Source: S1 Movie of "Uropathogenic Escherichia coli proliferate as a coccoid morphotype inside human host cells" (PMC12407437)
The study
The authors infect a confluent layer of immortalised human bladder epithelial cells (PD07i) with the cystitis strain UTI89, and use live fluorescence microscopy to follow growth, division and shape of single bacteria, comparing those inside host cells with those outside.

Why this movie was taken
It is part of the basic description of the infection model. UTI89 carries a plasmid producing mCherry throughout the bacterial cytoplasm (pseudocoloured magenta). Bladder cell membrane is stained with a live dye (gray). Bacteria were left with the cells for about 6 h, then the dish was washed and gentamicin, an antibiotic, was added to the medium at 50 µg/ml (gentamicin protection assay). Single panel, HILO illumination, 37 °C, 5% CO2. The printed clock runs from 0 to 120 min over 13 frames, so about 10 min apart; 0 is probably the start of imaging. Scale bar 2 µm.

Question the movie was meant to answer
Under gentamicin, what happens over time to the number, size and shape of bacteria inside and outside the bladder cell?

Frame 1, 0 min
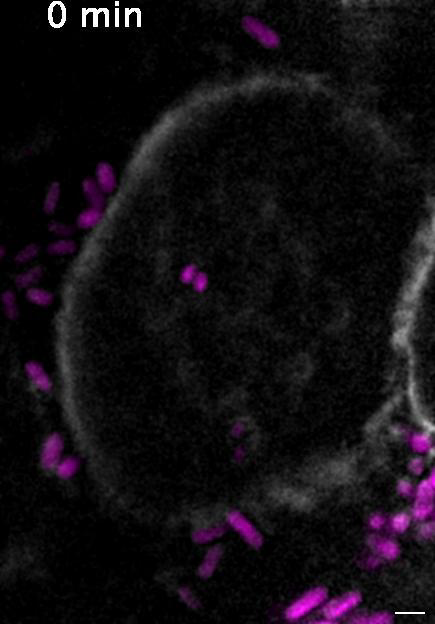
Bladder epithelial cells are being infected by UTI89, which typically grips host glycoproteins with FimH-tipped type 1 pili and is taken up in a membrane-bound vacuole. From other work, some bacteria later reach the cytosol and multiply into dense intracellular communities. Gentamicin separates the two populations: it enters respiring bacteria and corrupts translation at the 30S ribosomal subunit, but crosses host membranes poorly, so internalised bacteria should be shielded. The movie asks which bacteria then keep growing and dividing. Cytoplasmic mCherry reports bacterial shape and an intact envelope, but not viability, since the protein can persist in a dead cell.

At the start, the central host cell has a largely continuous outline and few bacteria within it. Two short bacteria, each about 1 µm long, lie touching near its middle, probably sisters from a recent division. Two fainter ones sit lower down with a faint curve of membrane dye along one side, possibly part of a vacuole, though one optical plane cannot prove enclosure. Many more bacteria lie outside, rods of roughly 1.5–2.5 µm along and near the cell margin, with a crowd near the junction with the neighbouring cell. The round profiles there may be rods seen end-on or genuinely short cells. Gentamicin has not yet visibly depleted the extracellular population.

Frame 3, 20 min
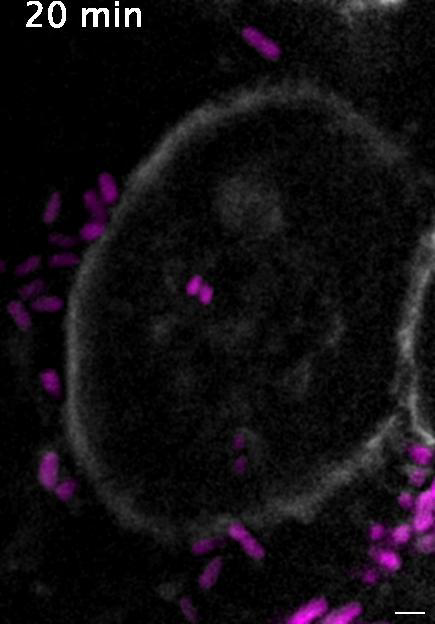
Gentamicin appears to be holding the extracellular UTI89 in growth arrest without destroying them. E. coli growing fast at 37 °C doubles in roughly 20–30 min, yet the rods along the host margin keep nearly the same number, arrangement and length. Blocked or corrupted translation would starve them of the proteins needed to elongate and divide. Their retained mCherry suggests they have not lysed, which fits a ribosome-targeting drug, but does not show they are alive. One rod beside the cell looks shorter, probably because it tilted.

Inside, both pairs remain and neither has divided. The central sisters look slightly longer, perhaps the first sign of growth, but the change is too small to separate from tilt or focus.

The host cell stays intact. Its lower margin resolves from a diffuse patch into a smoother edge, and a round dye-stained area about 4 µm wide appears within it by 10 min and persists. These could reflect membrane ruffling and a vacuole, or a small focal shift.

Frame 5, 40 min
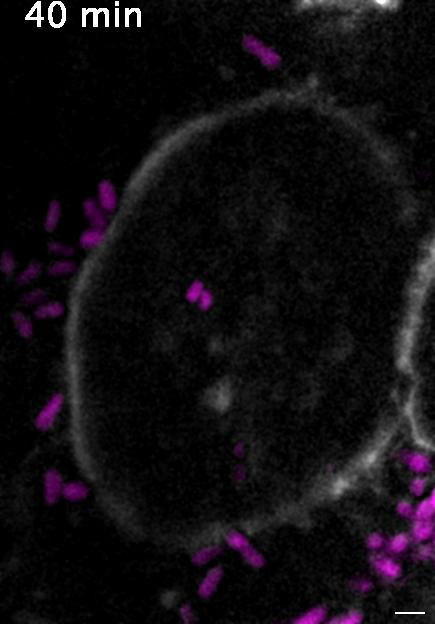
Neither bacterial population has divided by 40 min, but the central intracellular pair is probably growing slowly. One of its two touching cells has lengthened from about 1.0 µm at the start to 1.2 µm, while the other is almost unchanged, so the growth I suggested earlier remains possible though still close to what tilt could produce. Bacteria doubling every 20–30 min should have divided by now, so shelter from gentamicin has not meant rapid growth; a nutrient-poor compartment, adaptation after uptake or some drug entry could each explain it, and aminoglycosides do slowly penetrate mammalian cells [PMC5732358]. Another movie of this study (S3), which appears to show this same pair with FtsZ-mCitrine, has FtsZ, the tubulin-like protein that builds the division ring, banded across both midcells at 40 min. If so, the pair is preparing to divide. The lower pair stays two cells but dims, more likely by leaving the focal plane than by losing mCherry; the faint stained curve along its side is still there.

Outside, the rods keep their general size and do not divide, consistent with continued arrest without lysis. The rod beside the host cell looks long again, supporting tilt over shrinkage.

The host cell's internal membranes keep changing. The large round stained area fades at 30 min and is almost gone at 40 min, so it was transient or left the plane. A compact structure about 1–2 µm wide appears near the lower pair and remains, perhaps an endosome or lysosome, with no sign that it encloses bacteria.

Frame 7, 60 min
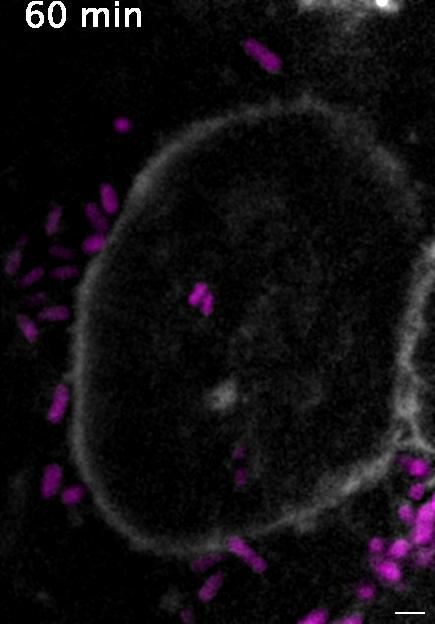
The central intracellular pair is growing, although neither cell has divided. The longer cell has gone from about 1.2 µm at 40 min to 1.4 µm at 50 and 1.5 µm at 60 min, and its sister from about 1.1 to nearly 1.3 µm. Successive small gains in both cells fit elongation before septation better than a change in tilt, while rods outside keep their length. The pair is therefore making new envelope and protein, so gentamicin is not blocking it, and the earlier apparent stasis was slow growth rather than a stop. Such a pace implies a doubling time well over an hour. In S3 Movie, which appears to show this same pair, FtsZ is concentrated at both midcells through this interval, as expected of rings preparing or starting to constrict. The lower pair remains two cells; it brightens at 50 min and dims again, which favours movement through focus over loss of mCherry.

Outside, the rods still neither lengthen nor divide, consistent with continued arrest and intact envelopes. A new round profile about 1 µm wide appears beyond the upper host margin; with no parent beside it, it probably drifted in, perhaps standing end-on.

The host cell remains intact. Its lower margin has become thinner and smoother, possibly through membrane remodelling or a focal shift, and the compact stained structure persists without visibly enclosing bacteria.

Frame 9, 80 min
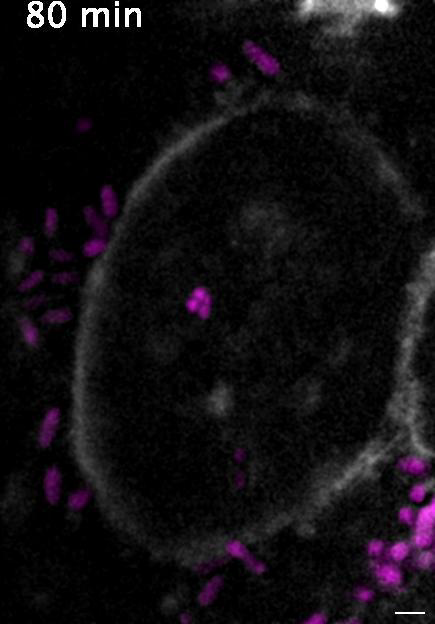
The central intracellular pair is dividing, the first multiplication in this movie. The two cells still lie side by side at 70 min, the longer one now about 1.6 µm, but by 80 min they form a compact cluster about 2 µm across with three or four rounded lobes, each roughly 0.8–1 µm. In this movie alone overlap could mimic this, but S3 Movie, which appears to show the same pair, has FtsZ tightened to a spot at both midcells at 70 min and largely gone from one of them at 80 min, as in septation. These bacteria are making protein and envelope despite gentamicin, and they septate at only about 1.3–1.6 µm, so the daughters are nearly coccoid. Touching daughters are expected just after septation and need not mean confinement.

The lower pair stays at two dim, short cells, so intracellular bacteria do not all divide on one schedule. A stained outline about 2 by 3 µm curves around it most clearly at 70 min; it has recurred in the same place since the start, so it is probably a vacuole membrane, whereas none is resolved around the dividing pair.

Outside, rods neither elongate nor divide; a few shift position or pass through, as loosely attached cells would, and a round bacterium now lies near a long rod beyond the upper host margin. The host's lower margin becomes diffuse again, so its earlier thinning was not lasting remodelling. A paler round stained area returns where the large one had faded.

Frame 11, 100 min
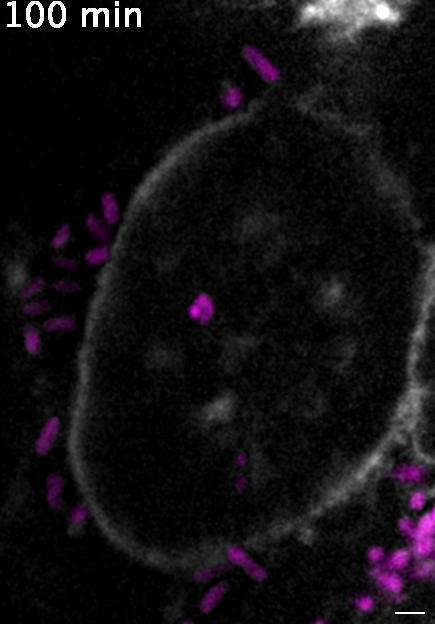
The central intracellular bacteria have finished dividing and show no further visible growth. Their cluster stays compact, about 2 µm across, with the same mCherry area from 80 to 100 min, while its three or four lobes become less distinct as the short daughters round up and pack together. In S3 Movie, which appears to show the same cells, the midcell FtsZ has dispersed by 90 min, which supports completed septation in both cells and argues against mere overlap of the original two. A pause is expected if each newborn must grow slowly again before assembling a ring, though packing in depth could hide some increase.

The lower pair remains two short, dim cells, with no change in their spacing. The stained outline along one side of it is strong again at 90 min and weaker at 100 min, in the same place as before, so it is probably a vacuole membrane that varies with focus; its far side is too faint here to prove closure.

Outside, the rods neither lengthen nor divide, consistent with continued gentamicin arrest without widespread lysis. The round bacterium beyond the upper host margin lies beside the long rod at 90 min and moves closer to the margin by 100 min, its centre still about 1.5 µm out, through chance drift or perhaps pili. The host persists, though its upper margin becomes diffuse, through membrane movement or a focal shift. A second compact stained body, perhaps another endosome, appears inside it at 100 min.

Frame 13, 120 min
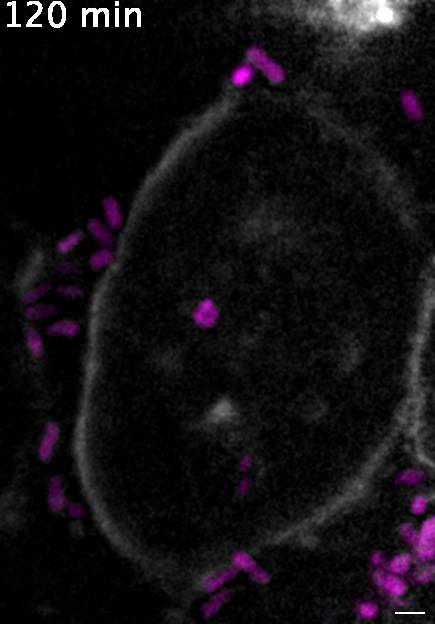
The central intracellular bacteria now form a small clone of about four short cells, whose number has not clearly risen since 80 min. Their lobes form a tight rosette around a dimmer centre at 110 min and a rounded cluster, still just under 2 µm across, by 120 min. One round of division in two hours is slow for E. coli, and septating at about 1.3–1.6 µm keeps daughters almost coccoid. Confinement could hold them together, but no membrane is resolved around them, and daughters that have just separated may simply stay in contact.

The lower pair has not grown. Faint mCherry between its two cells at 120 min is only slightly stronger than it was at 70 min, and their spacing and end-to-end length, about 2.5 µm, stay within the earlier range, so tilt or focus is enough to explain it. Over the whole movie the stained outline beside this pair stays in one place, favouring a vacuole around bacteria that are not dividing; the pair with no visible vacuole is the one that divides, which may or may not be coincidence.

Outside, existing rods remain arrested and intact; a new one beyond the upper host margin probably drifted in. The host's upper end tapers outward, and the round bacterium moves about 1.7 µm with it, favouring attachment. The second compact stained body is gone, while the round stained area has strengthened again, so host endomembranes stay dynamic. Gentamicin thus separates growth states here, but mCherry cannot show which bacteria are viable.

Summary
UTI89 binds bladder epithelial cells, and some bacteria are internalised. Gentamicin crosses host membranes poorly, so it should act mainly on bacteria outside by corrupting translation. At 0 min the host cell holds two pairs of short bacteria. The central pair grows slowly: its longer cell goes from about 1.0 µm at the start to 1.2 µm at 40, 1.5 µm at 60 and 1.6 µm at 70 min, and its sister from 1.0 to 1.3 µm. By 80 min the pair has become a compact cluster of three or four lobes, and at 120 min it still looks like about four tightly packed, nearly coccoid cells. S3 Movie of the same paper appears to show this same pair: FtsZ bands both midcells at 40 min, tightens by 70 min and has dispersed by 90 min, so both cells very probably divided. The lower pair stays two dim cells throughout, beside a stained outline about 2 by 3 µm that recurs in one place and is probably a vacuole membrane. Outside, rods that can be followed neither lengthen nor divide, and they keep their mCherry, consistent with arrest without widespread lysis. A few arrive, shift or leave the field. The host margin persists while internal dye-stained structures come and go. Slow growth of the central pair may reflect limited nutrients, adaptation after uptake or a little drug entry, which the movie cannot distinguish.

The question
The movie answers this largely for one host cell. Inside, the central pair goes from two cells to longer cells (1.3–1.6 µm by 70 min), then to about four of roughly 0.8–1 µm (80–120 min), one division in two hours. The lower pair neither increases nor lengthens. Outside, rods near the host are about 1.4–2.7 µm long, and none shows clear growth or division from 0 to 120 min; one isolated rod stays near 2.6 µm, and changes in number fit movement or focus. In S8 Movie, extracellular UTI89 under the same gentamicin dose also do not divide visibly over more than four hours. Intracellular bacteria are therefore shorter, and at least one pair multiplies while those outside do not. With only two intracellular pairs, one optical plane, overlapping cells and no viability marker, the movie cannot establish population rates, exact counts, full enclosure or killing.

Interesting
1. The two intracellular pairs behave differently: the central pair divides by about 80 min, while the lower pair does not change. A stained outline accompanies the lower pair but none is resolved around the central one, so they may occupy different compartments, for example a vacuole and the cytosol, or have taken up different amounts of gentamicin. Confidence is high for the difference and low for the cause, since the dye may not label every vacuole. Z-stacks with LAMP1 or galectin markers and fluorescent gentamicin would test it.

2. The central bacteria divide at only about 1.3–1.6 µm and remain a tight cluster of near-spheres. Slow growth with a small division size could explain this without a confining vacuole. Confidence is moderate to high for the short division length, from two cells. Comparing size at division with growth rate in many cells, in 3D and with gentamicin-free controls, would test whether slow growth, the host compartment or residual drug sets it.

3. A round bacterium comes close to the upper host margin at 100–110 min and moves with it by 120 min, suggesting that a bacterium under gentamicin can still attach. Pili assembled earlier could suffice without new protein synthesis. Confidence is low, from one cell. A fimH mutant or added mannose, with a viability reporter, would test this.

